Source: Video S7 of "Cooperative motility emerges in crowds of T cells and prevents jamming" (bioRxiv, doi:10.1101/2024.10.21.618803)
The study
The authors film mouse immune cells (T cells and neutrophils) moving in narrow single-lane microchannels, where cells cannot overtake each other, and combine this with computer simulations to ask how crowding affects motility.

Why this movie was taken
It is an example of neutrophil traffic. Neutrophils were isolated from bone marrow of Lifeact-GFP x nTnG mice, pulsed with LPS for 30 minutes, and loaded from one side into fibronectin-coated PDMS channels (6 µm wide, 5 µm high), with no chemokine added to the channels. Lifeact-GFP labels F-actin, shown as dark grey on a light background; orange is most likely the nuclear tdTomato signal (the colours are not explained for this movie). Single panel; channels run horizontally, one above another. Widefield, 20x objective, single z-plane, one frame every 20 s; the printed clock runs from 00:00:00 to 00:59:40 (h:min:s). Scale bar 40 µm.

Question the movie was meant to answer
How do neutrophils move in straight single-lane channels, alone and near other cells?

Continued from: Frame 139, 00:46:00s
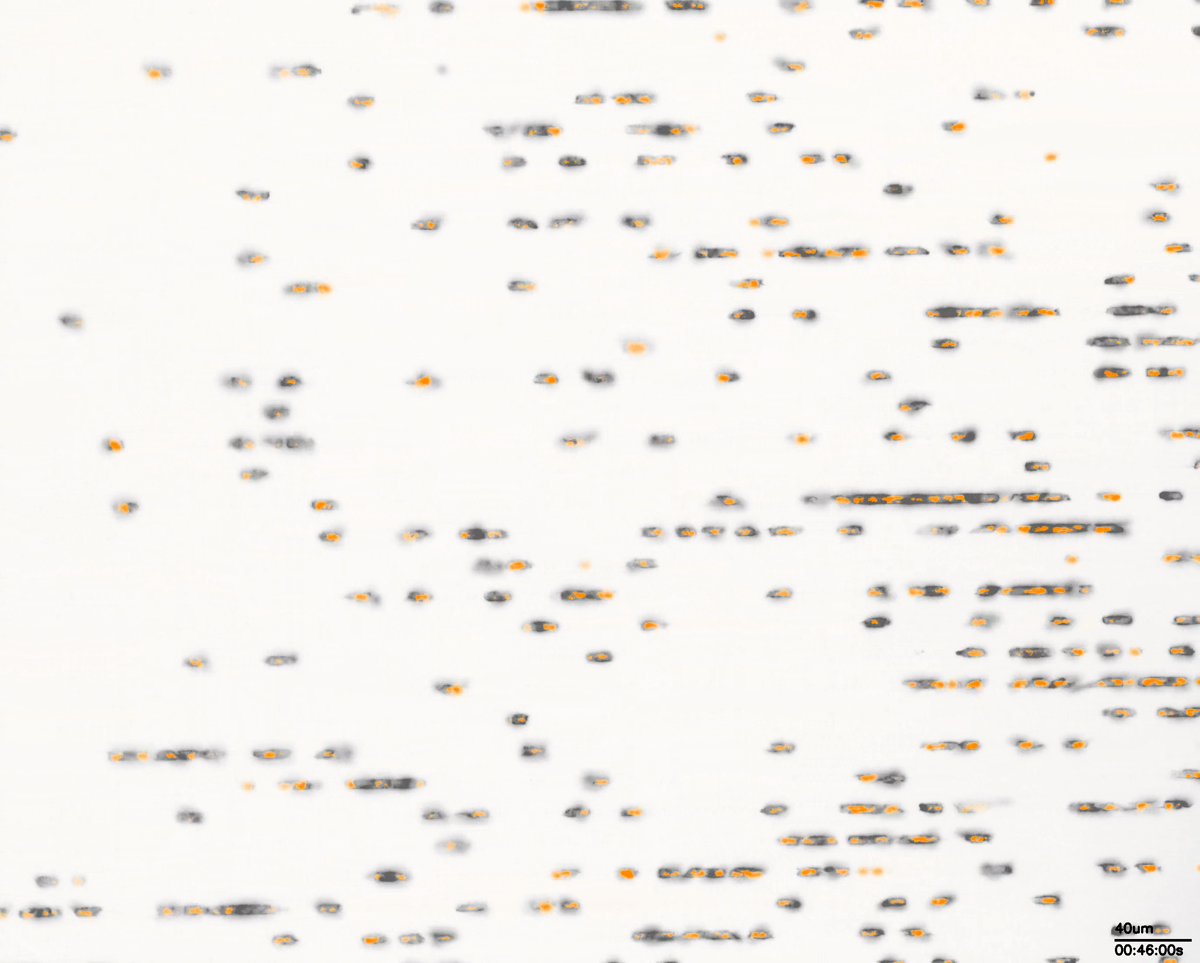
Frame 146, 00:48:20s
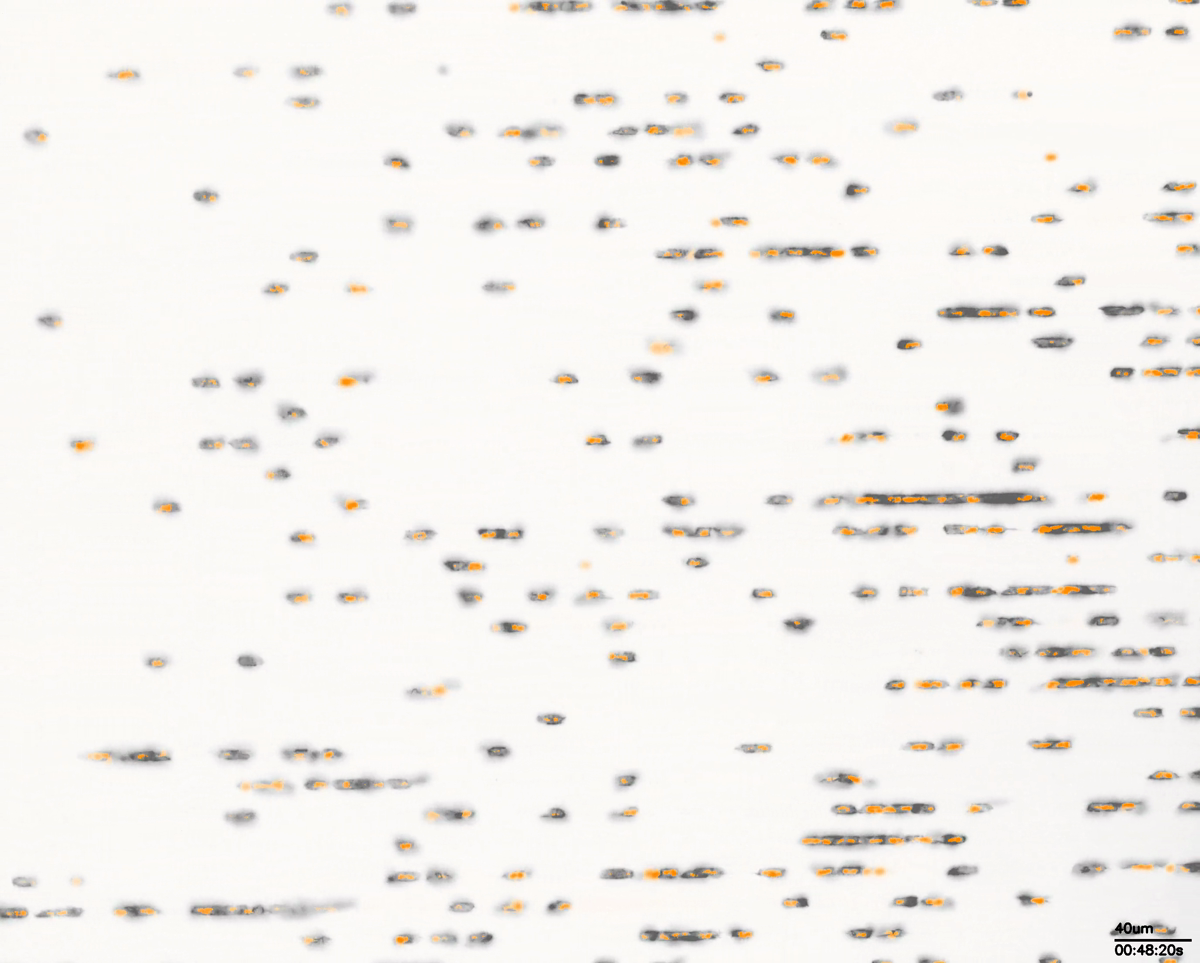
The neutrophil jams now exchange cells at both ends. By about 00:46:40 the mid-crowd train's outermost cell had begun to separate, and a second later followed, while the pair behind closed onto the core. Some cells thus still crawl while the core stays put.

Opposed motion continues to build queues. In a lower crowded channel, outer cells moved about 12 µm crowdward and a rear single moved outward, compacting a train of roughly 80 µm. In an upper channel, four mostly separate cells moved crowdward while three inner ones moved outward. Bulk flow cannot explain both directions in one lane, so these cells probably set their own polarity.

Contacts remain temporary. Two crowd-zone cells touched around 00:47:20, then parted; sparse-zone touching pairs also separated. One compact mid-field cluster opened into three singles. The long lower train caught its stalled leader at about 00:46:40 and moved on with it as a compact block of some 40 µm, but its rear cell drifted crowdward and dropped off, so the train gained at the front what it lost behind.

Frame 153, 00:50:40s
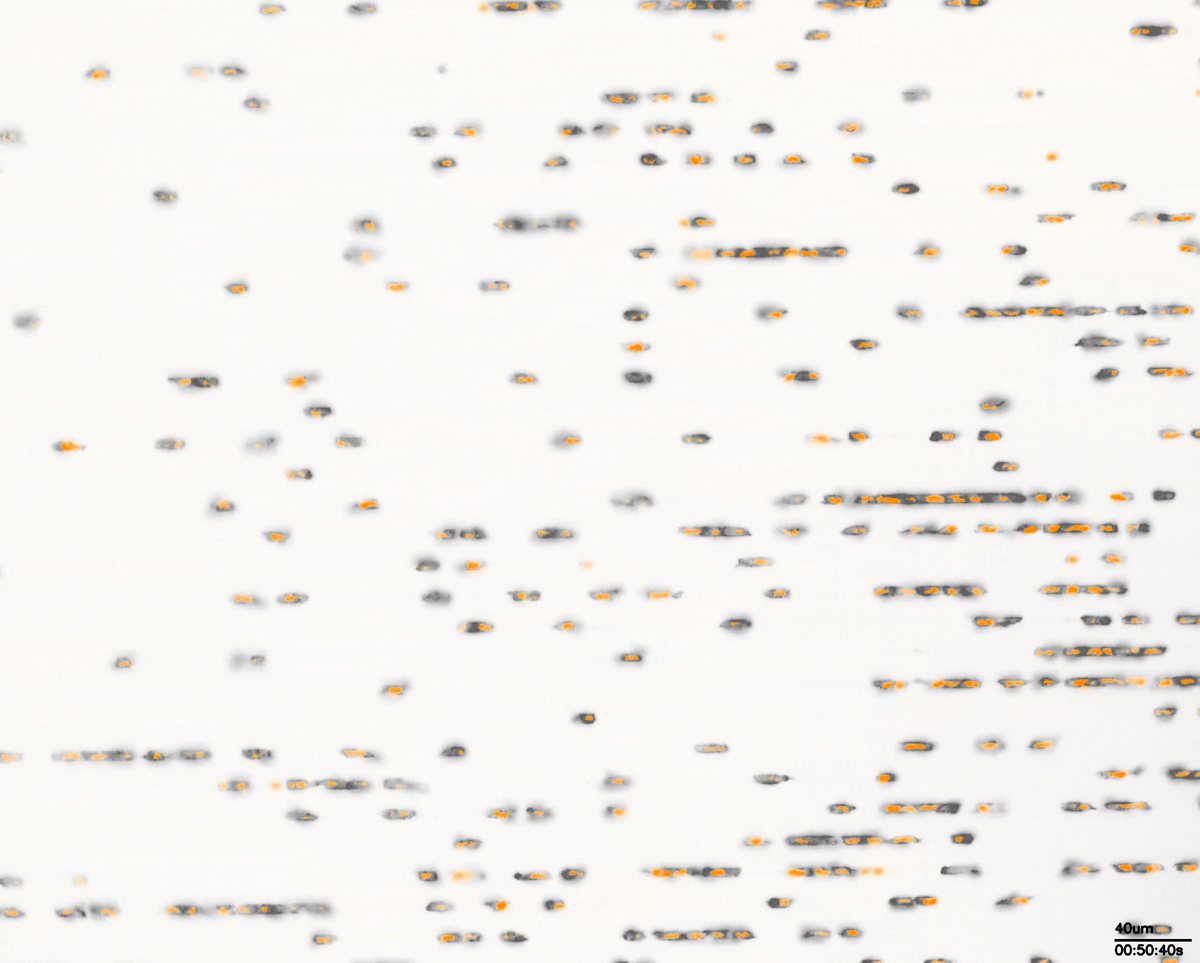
Neutrophils keep swapping partners without the traffic moving as a whole. In one sparse mid-field channel, a touching pair split by about 00:49:00, and each cell then met a neighbour coming toward it, forming two new pairs. Separation probably reflects opposed polarities, with little lasting adhesion. In a lower channel, by contrast, two cells that met head-on changed places: a crowdward cell with a faint nucleus and an outward one with a bright nucleus touched at about 00:49:00, and by 00:50:20 each had emerged beyond the other and kept its direction.

Adjacent upper channels show opposite bias: in one, seven separated cells all shifted crowdward, by roughly 3–25 µm, while most cells in the next moved outward. Unequal displacements argue against simple bulk flow, and the opposite directions against one field-wide cue; local signals remain possible.

The mid-crowd jam's core still barely moves, although an outer cell joined it and two crowd-side cells loosened. Lower in the crowd, one train closed from both ends, whereas the compact 80 µm train opened as its front cell crawled about 30 µm outward.

The long lower train has taken its dropped rear cell back and spans roughly 83 µm, so losing a member is reversible.

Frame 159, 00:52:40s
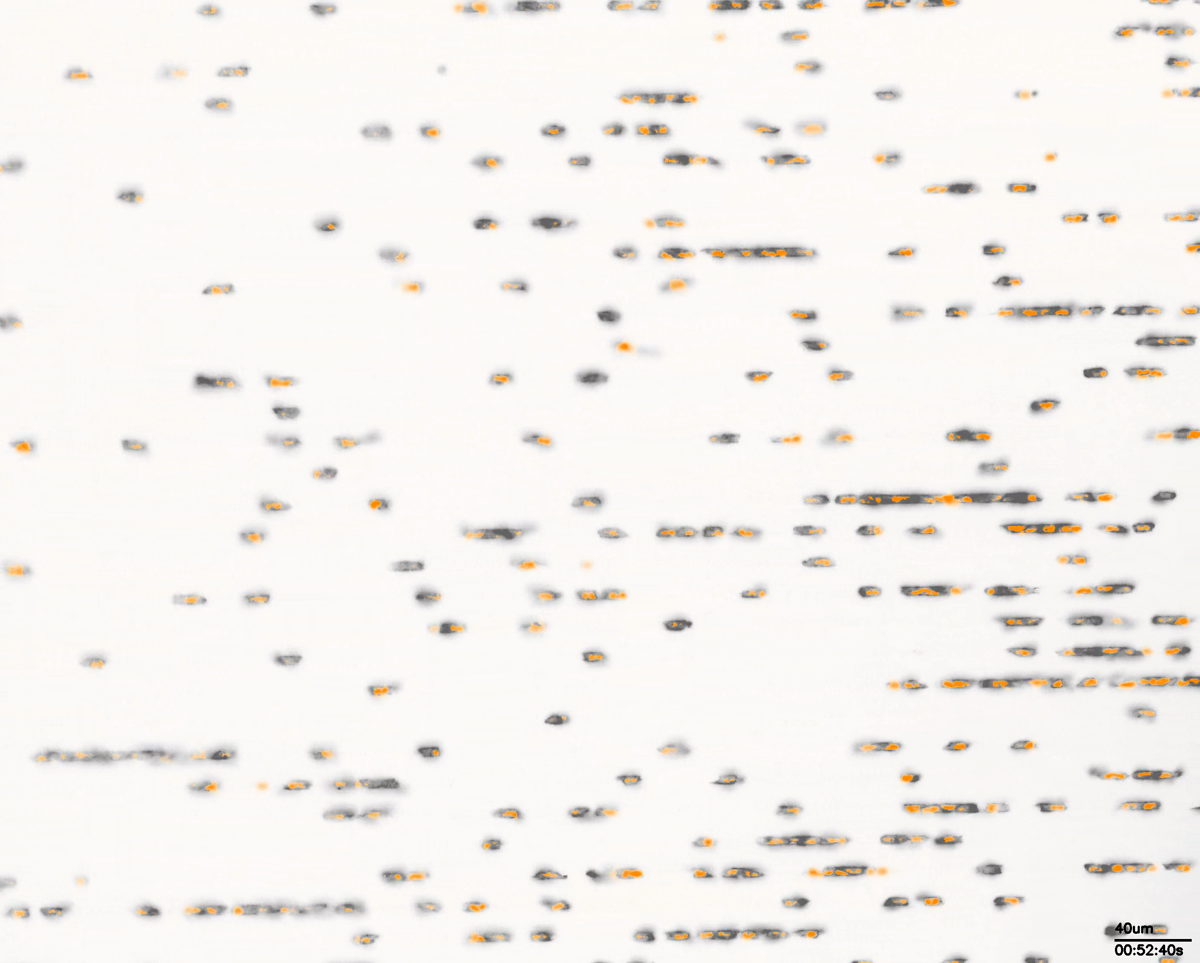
Neutrophils in adjacent lanes are keeping opposite directional biases. In the upper channel where seven cells had drifted crowdward, they all moved that way again, by roughly 3–21 µm, while most cells one channel over again moved outward. Persistence probably comes from stable individual polarity, though local signals remain possible. In the crowdward lane, faster cells caught slower ones and formed two pairs, so trains assemble by catch-up in either direction.

Direction can also survive a collision. In another upper lane, a crowdward cell with strong F-actin and a faint nucleus met an outward cell with a bright nucleus at about 00:52:00; by 00:52:40 the bright nucleus was on the outer side, so the two have most simply slid past each other.

The mid-crowd jam's core again barely moved, yet in the channel below, several separate cells moved outward by 13–25 µm, one closing onto a three-cell train. Local neighbour arrangement thus probably matters more than general crowding.

Elsewhere, a touching pair split, its cells moving about 22 µm outward and 16 µm crowdward, while three mid-field singles closed from both ends into a 40 µm train. One lower train gathered a trailing cell as it moved outward; another, about 85 µm long, shifted crowdward, its rear edge farther than its front. Its cells probably repolarised, since open channel lay behind them.

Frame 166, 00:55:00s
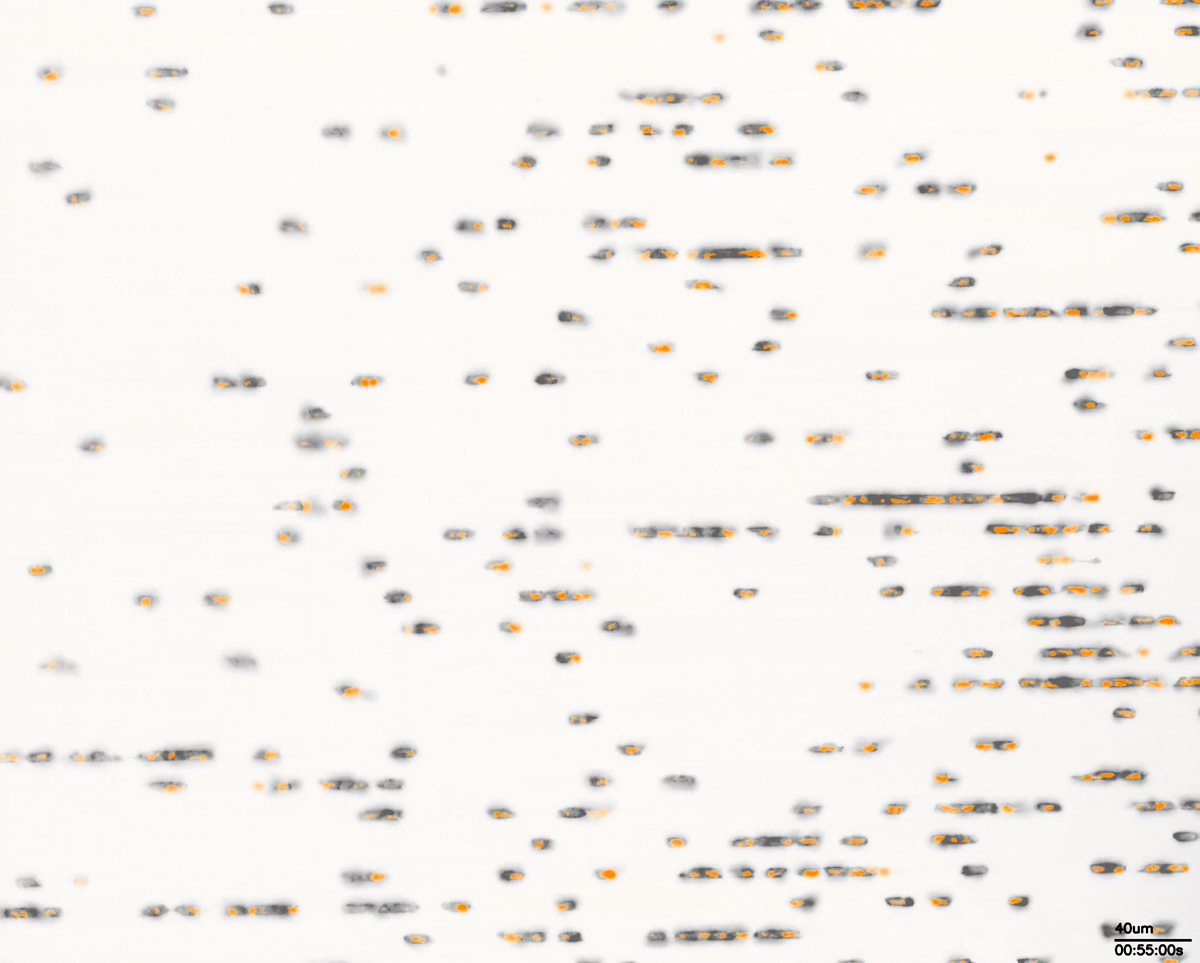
Long neutrophil trains can dissolve quickly while jams persist, so stability seems to depend on how the cells' polarities are arranged rather than on train length. Near the uncrowded edge, a train of about 105 µm opened into three groups as its front cells moved outward to the edge of view and its rear advanced only about 12 µm. In another lower channel, a train gathered an outer cell by about 00:53:20, then broke apart. Its rearmost cells ended beside a single approaching from the crowd.

By contrast, the mid-crowd jam took in a cell at each end and now spans roughly 130 µm, its outer edge nearly fixed. Its members probably press inward from both sides. One channel below, most cells crawled outward by about 8–30 µm.

Higher in the crowd, two outer cells moved 13–20 µm crowdward and closed onto a train, making a 115 µm queue. The two oppositely biased upper lanes kept their directions, but crowdward cells met a stationary pair and compacted. Persistent polarity can thus build a queue against any slow neighbour.

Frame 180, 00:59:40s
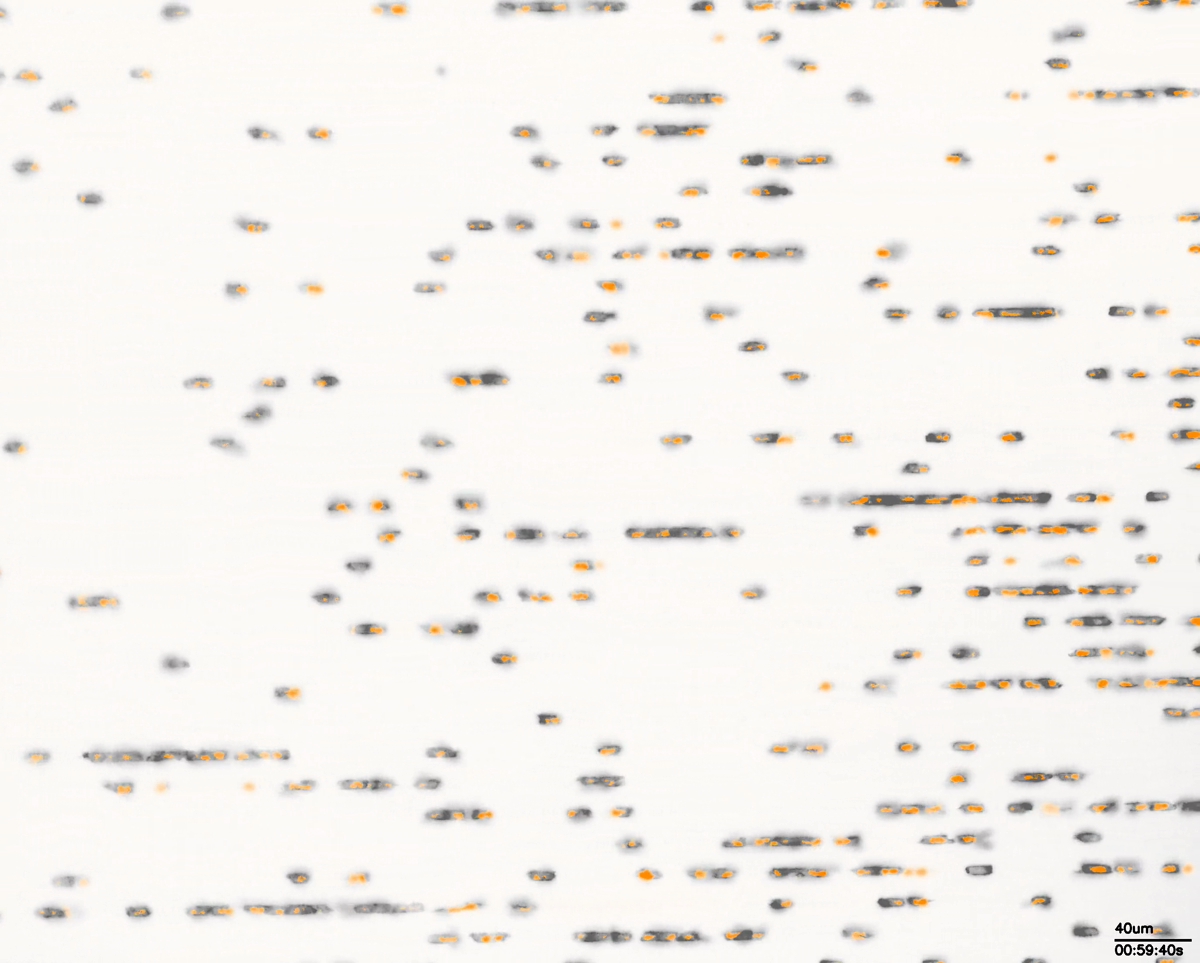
The neutrophils end the hour much as they have behaved throughout: individually motile, repeatedly joining and leaving queues. The train that opened near the uncrowded edge closed up again within five minutes to about 105 µm, because its outer cells turned crowdward and rejoined the core while a cell from behind came in, so its dissolution was temporary. The upper crowd's 115 µm queue did the reverse. Two rear cells separated first, then two outer cells moved out one after the other, leaving a compact core of about 45 µm.

The mid-crowd jam's core stayed nearly fixed while its outermost cell left, rejoined by about 00:58:00 and has left again, so blocked cells probably keep a working motor and repolarise repeatedly.

Contact need not slow motion: in one upper lane, a single and the pair behind it ran about 90 µm outward at roughly 19 µm/min. The pair tightened, and from about 00:58:00 the follower's bright nucleus moved from the pair's rear to its front, so it appears to have overtaken its partner while both kept running. The adjacent lane shifted crowdward by about 8–28 µm. Together this favours self-set polarity with local blocking that is sometimes evaded, though the movie cannot separate contact cues from short-range attractants.

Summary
LPS-primed neutrophils crawl as polarised, actin-rich bodies in narrow lanes, so each cell's self-set direction meets the limit imposed by its neighbours. Separated cells typically moved at about 7 µm/min, the fastest tenth above 12. About 84% of the moving ones headed outward in the first eight minutes, falling to roughly two thirds from mid-hour on as more ran crowdward. Faster followers caught slower leaders, and opposed cells met head-on. The resulting trains dissolved when edge cells crawled away or reversed, which suggests little lasting adhesion. Some meetings ended with the two cells changing places.

Train fates diverged. One lower train assembled by about 00:05:00 and travelled some 440 µm outward by 00:48:20 (about 10 µm/min), gaining and losing members; it opened by 00:55:00 and closed again by 00:59:40. In mid-crowd, a 120–160 µm train slowly shifted and then partly broke up; the lane re-fused into a jam between about 00:35:00 and 00:43:20, which kept nearly the same place to the end while edge cells left and returned. Aligned polarities probably let the first train travel, and opposed ones probably hold the jam.

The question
The movie answers this partly. Clearly, lone neutrophils crawl fast and persistently in either direction and often reverse unprompted: dozens turned round with no visible neighbour within 40 µm (for example at 00:32:00). Near others, they follow, queue, stall, turn back or change places: catch-up trains appear from 00:07:40, a mutual turn-back at about 00:29:40–00:31:00, a travelling train to 00:48:20, and a jam to 00:59:40. The lanes are not strictly single file: in at least nine meetings, cells with different nuclear and Lifeact brightness ended up in the opposite order (for example 00:11:00–00:12:40, 00:19:20–00:20:40, 00:27:00–00:27:40, 00:52:00–00:52:40). Crawling cells also drove F-actin-poor nuclear bodies ahead of them by tens of µm (00:05:20–00:16:00), so they can push a passive load. Neighbours limit position more than they disable motility, since trains can travel at single-cell speeds (00:12:20) and a touching pair reached 19 µm/min (before 00:59:40). The movie does not show whether contact causes reversal, whether cells push live neighbours, or whether secreted attractants contribute. One recording without unprimed controls cannot generalise.

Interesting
1. Neutrophils sometimes pass each other in a lane meant for one cell. The swap of brightness is clear; how they fit is a guess, perhaps sliding along a corner or over each other. It matters because a velocity swap after a bounce and a pass look alike unless cells can be told apart. Two-colour mixed populations and confocal cross-sections, in channels of several widths, would measure how often it happens and what it depends on.

2. The jam keeps its place while its edge cells leave and rejoin (00:46:00–00:59:40). Opposed motors may balance inside it. The behaviour is clear; the mechanism is a guess. Imaging myosin II or a front marker alongside wall-force sensors would show each cell's polarity and load.

3. Some head-on partners turn back after about a minute, yet many cells reverse with no neighbour near. Contact may only bias spontaneous repolarisation. In neutrophil-like HL60 cells in channels, receptor activation at the rear reverses weakly polarised, slow cells more readily than strongly polarised ones, which myosin II keeps refractory (PMC8595366), so polarity strength might decide who turns. I am sure of the pattern and unsure of the cause. Reversal rates with and without contact could be compared using faster imaging, with LTB4 receptor-deficient cells testing for an attractant.

